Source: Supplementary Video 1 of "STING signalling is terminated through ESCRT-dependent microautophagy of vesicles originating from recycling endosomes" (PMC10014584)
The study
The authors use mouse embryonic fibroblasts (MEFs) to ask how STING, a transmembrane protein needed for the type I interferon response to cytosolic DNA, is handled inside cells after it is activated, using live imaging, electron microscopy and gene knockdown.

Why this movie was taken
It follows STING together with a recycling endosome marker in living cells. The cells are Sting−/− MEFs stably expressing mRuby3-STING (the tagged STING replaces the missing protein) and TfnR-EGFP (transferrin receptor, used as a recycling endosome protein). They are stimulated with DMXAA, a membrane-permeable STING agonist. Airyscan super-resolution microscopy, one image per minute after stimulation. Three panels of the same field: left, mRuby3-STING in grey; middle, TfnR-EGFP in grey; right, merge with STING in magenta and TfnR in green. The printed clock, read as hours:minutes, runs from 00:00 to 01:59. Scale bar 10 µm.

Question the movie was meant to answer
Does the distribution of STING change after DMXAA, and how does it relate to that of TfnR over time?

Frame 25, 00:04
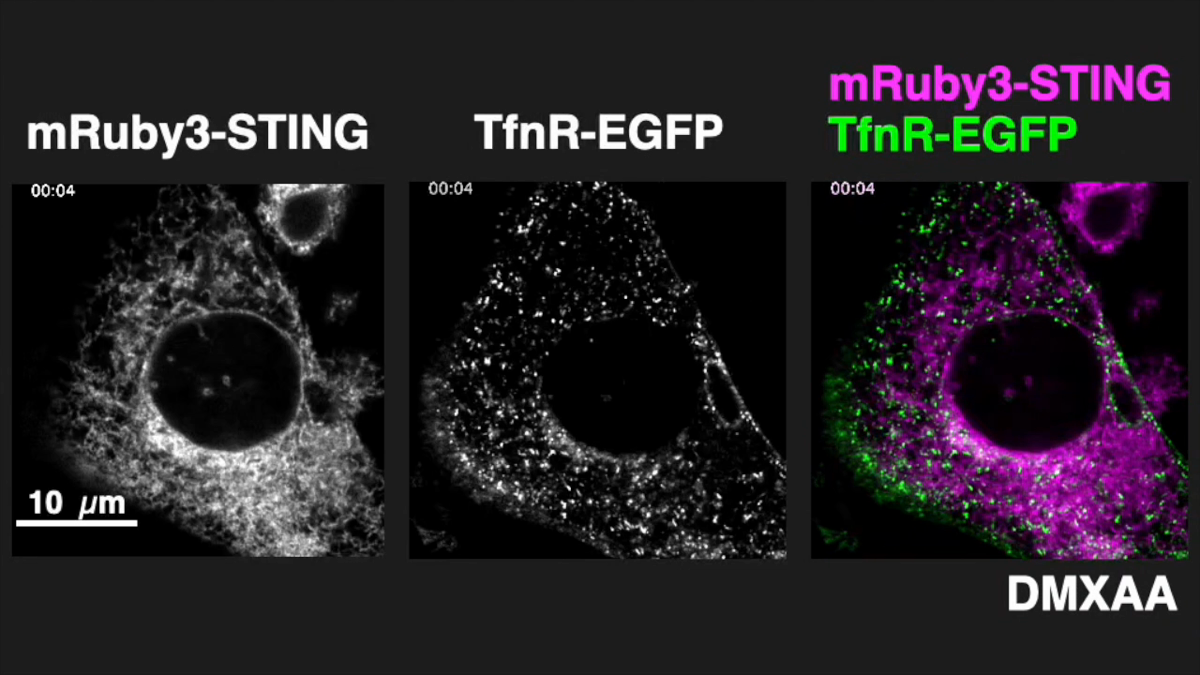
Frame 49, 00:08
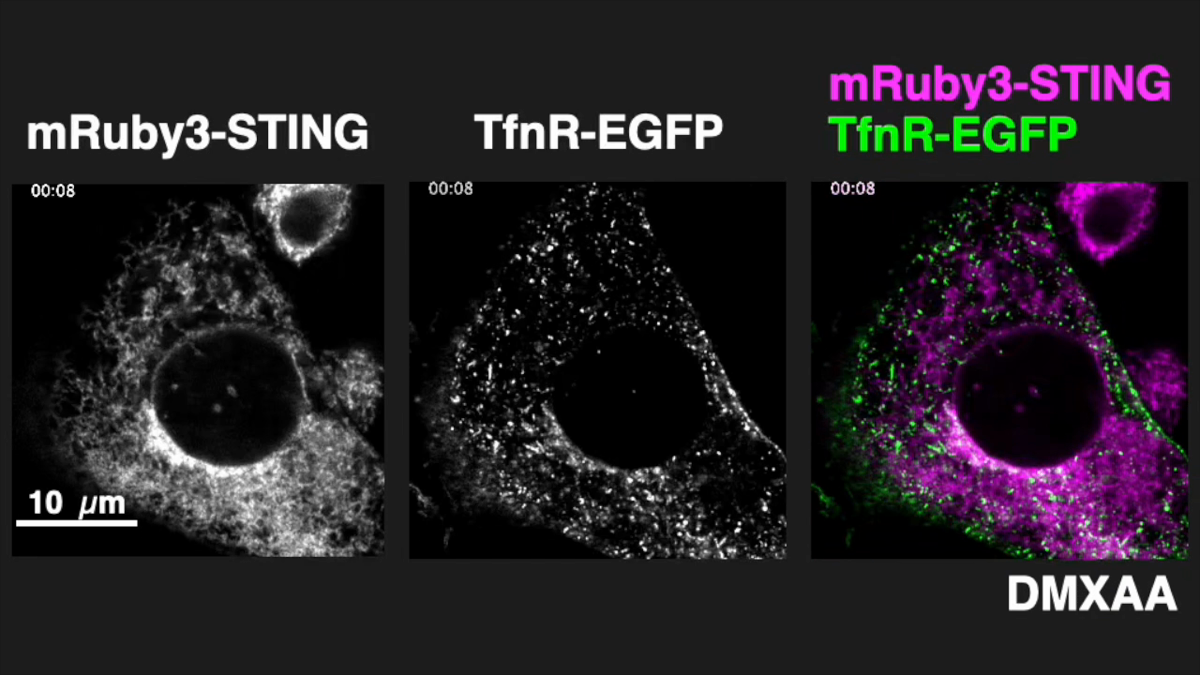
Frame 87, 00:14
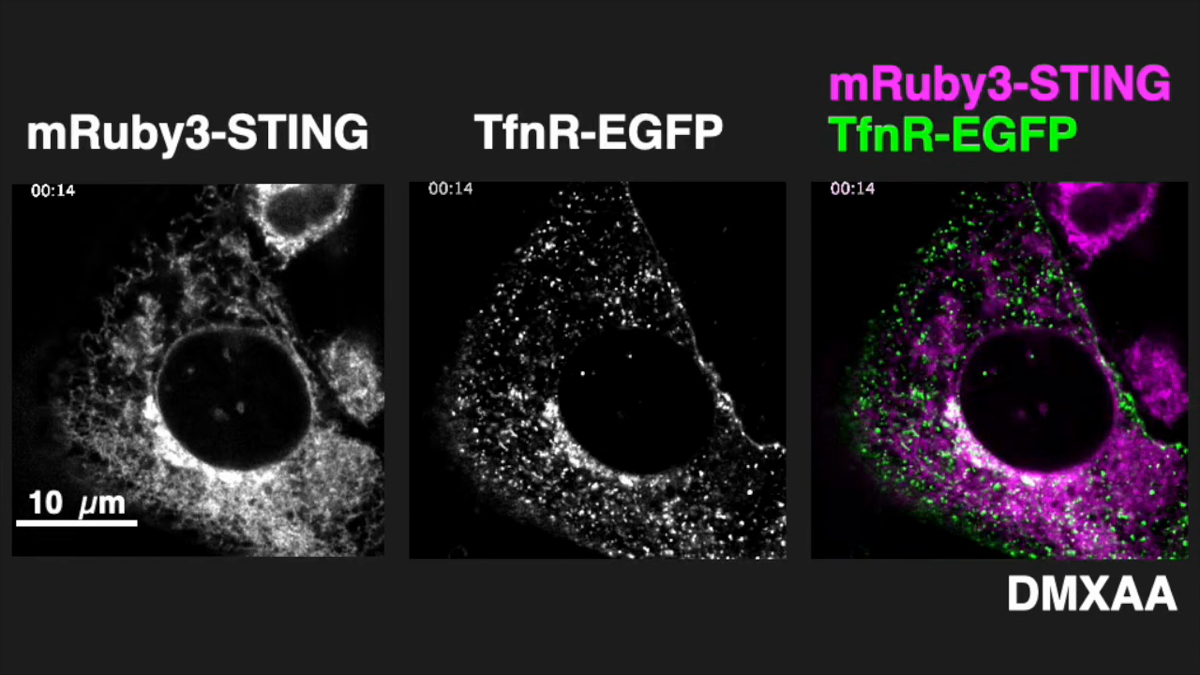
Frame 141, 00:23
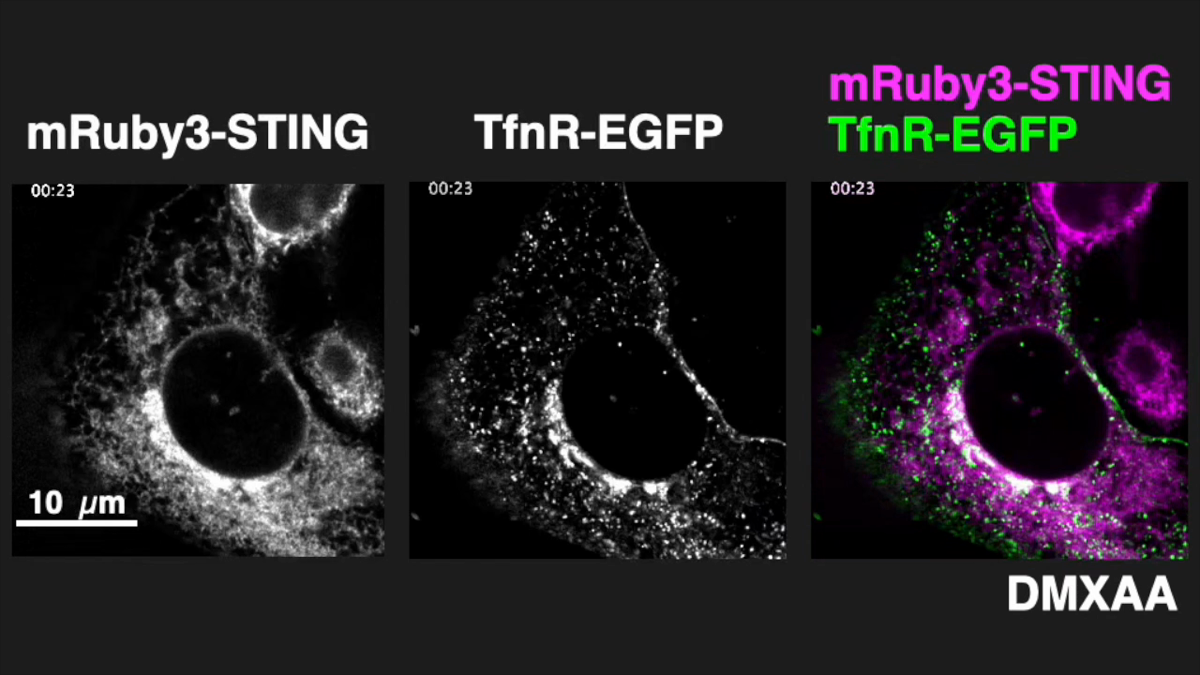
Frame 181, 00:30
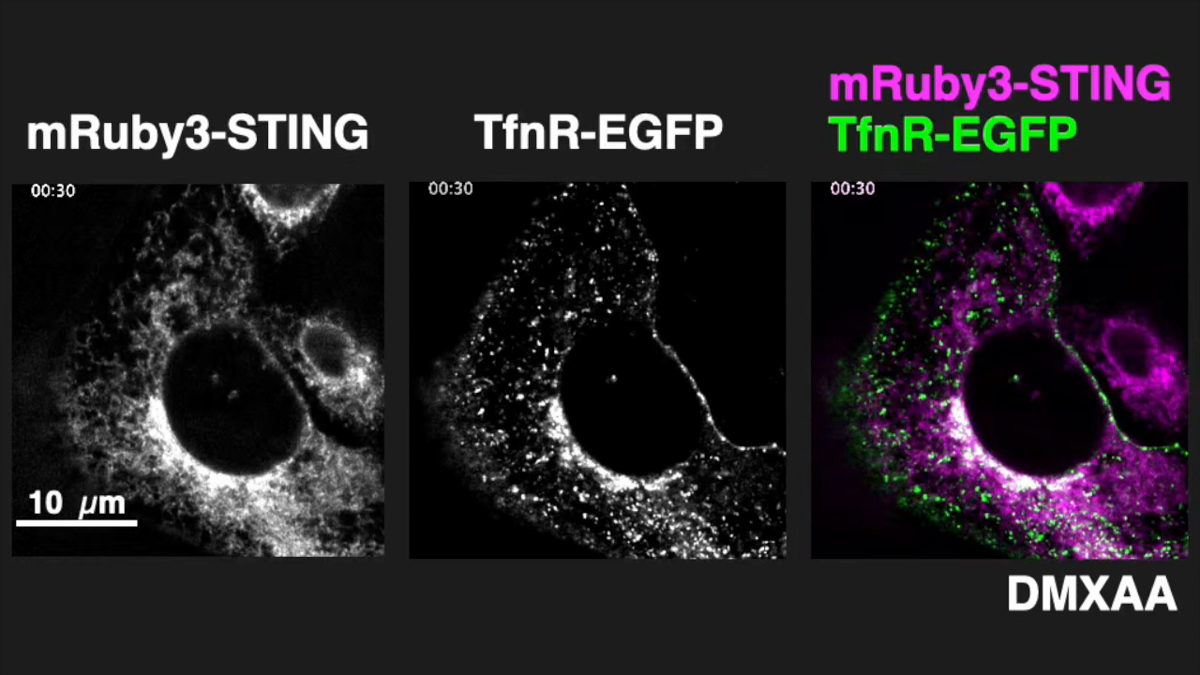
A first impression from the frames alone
TfnR concentrates beside the nucleus almost in step with STING. Frames: TfnR-EGFP starts as scattered puncta. By 00:14 it concentrates in the same crescent as STING, it forms thick clumps at about 00:18 to 00:24, and it stays dense afterwards. My earlier notes put its perinuclear enrichment at about 1.5-fold at the start and over 4-fold by 00:30, roughly as fast as STING. Established knowledge: recycling endosomes often lie near the Golgi and centrosome, and DMXAA would be expected to move STING rather than TfnR. Inference: activated STING may draw recycling endosomes inward, slow TfnR return to the surface, or trap TfnR at the trans-Golgi. STING would then be remodelling the compartment rather than only passing through it. Drift in focus or cell height could contribute.

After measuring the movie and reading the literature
Recycling-endosome protein gathers beside nucleus where STING collects
In one mouse cell (1 of 1 that could be scored) given a STING-activating drug, a recycling-endosome protein that starts mostly scattered becomes concentrated beside the nucleus within about 15 minutes, where STING is also collecting, but nothing in the movie shows that STING causes it.

The test that would settle cause is missing: no vehicle movie, no early time course in Sting-/- cells, no volume imaging. What follows concerns one cell and one plane.

In that cell (1 of 1 scorable) the recycling-endosome marker changes its distribution. TfnR begins mostly scattered, with a faint band beside the nucleus; the band becomes a dense crescent where STING also collects. TfnR in a 2 µm arc goes from 40 to 98 display units by 14 min and 127 by 30 min, and the arc/cytoplasm ratio from about 1.5 to 3.9. The arc's share of displayed TfnR rises from 8-10% to 21%. The observation stands. It is not red-to-green bleed-through: neighbours with equally bright STING and no TfnR-EGFP have essentially zero green.

Several measurements weaken the step from 'brighter crescent' to 'endosomes moved in'. There is an early jump while the field settles. The TfnR-defined cell area shrinks 17% by 30 min, and because TfnR defines it, peripheral loss and area loss are not independent. Displayed total rises 13%. The opposite ring, steady to about 20 min, rises later and was imperfectly outlined. Against a pure focus account, nuclear area falls only 7% and ER texture shows no trend. I put a real gathering at about 65%.

'Almost in step' is fair but unsettled. By raw intensity STING leads, 4-6 against 13-14 min; by ratio there is no lead, 18 against 16 min. Fine correlation within the arc reaches 0.5 by 14 min, unevenly, earlier than the 60 min in the text. Single-molecule work in the same system finds STING-TfnR overlap only at 120-360 min. My inference is that crowded Golgi and recycling membranes lie closer than this microscope can separate.

Cause is open. Printed Sting-/- cells given DMXAA for 3 h still show juxtanuclear TfnR, unmeasured, which speaks against a strict need for STING. Rab11 looks perinuclear at 30 min in different, unquantified cells. Medium change, light or reshaping could suffice. STING as cause: about 27%.

The paper prints this cell, with the crescent faint at 15 and strong at 60 min, but in the text I read it concerns STING reaching recycling endosomes. My searches of open papers found no account of STING gathering TfnR. What is left is a measured early redistribution in one cell, and a cheap experiment to ask whether STING has anything to do with it.

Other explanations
1. Plane shift or cell reshaping brings an existing pool into view, as the main cause: about 31%. For: faint band at 00:00, early jump, TfnR mask -17% at 30 min, basal margin dims, upper ring also rises after 22 min, nucleus reshapes beside the neighbour. Against: nuclear area only -7%, ER texture without trend, thin fibres outside the lower margin (probably ventral, my reading) still visible at about 16-20 min, strong angular selectivity to 20 min.
2. Real gathering independent of STING (medium change, light, temperature, DMXAA off-target): about 38%. For: medium changed before imaging and repeated Airyscan exposure; juxtanuclear TfnR in printed Sting-/- examples at 3 h of DMXAA. Against: 37 C and 5% CO2 held; no data at 15-30 min either way.
3. Real gathering caused by STING (draws in, or retains, recycling endosomes): about 27%. For: follows or accompanies STING arrival; fine correlation rises. Against: no control; Sting-/- examples above; coincidence in one cell.
4. Bleed-through, display rescaling or repeated frames: about 4%. Bleed-through refuted by TfnR-negative neighbours; every minute differs.

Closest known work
Nearest: PMC10014584 (opened, source): same cell, crescent visible in its stills; interpreted as STING reaching TfnR compartments at 60 min.
PMC10784591 (opened, passages): Sting-/- MEFs, DMXAA, TfnR-HaloTag; single-molecule STING-TfnR and STING-Rab11 colocalisation increases only at 120-360 min. It bears on overlap, not TfnR position, and speaks against early sharing of one membrane here.
PMC4919521 (opened, passages): STING on Golgi at 60 min, Rab11 at 240 min.
PMC12190477 (opened, passages): STING-induced LC3/ubiquitin vesicles cluster near the nucleus over hours through p62/NBR1; different marker and time.
PMC8740049, PMC9930166 (opened, keyword only): no relevant passage on STING gathering TfnR.
PMC10897221, PMC2826298, PMC10267698: search openings only, not opened.
Left as new: only the measured early (8-30 min) TfnR redistribution in one cell; the causal link is untested.

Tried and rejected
Bleed-through (refuted by neighbours). Duplicate frames (refuted). Display gain as sole cause (total +13% against arc +3-fold). Single-panel STING kinetics (clipped; merge repeated, a check, but ratio curves still show no lead). Raw arc correlation (shared edge; replaced by high-pass and shifted controls). Upper ring as a clean control (downgraded: rises after 22 min, outline irregular). TfnR-derived cell mask as an independent area measure (downgraded: circular). Videos 2 and 3 as controls (no TfnR).

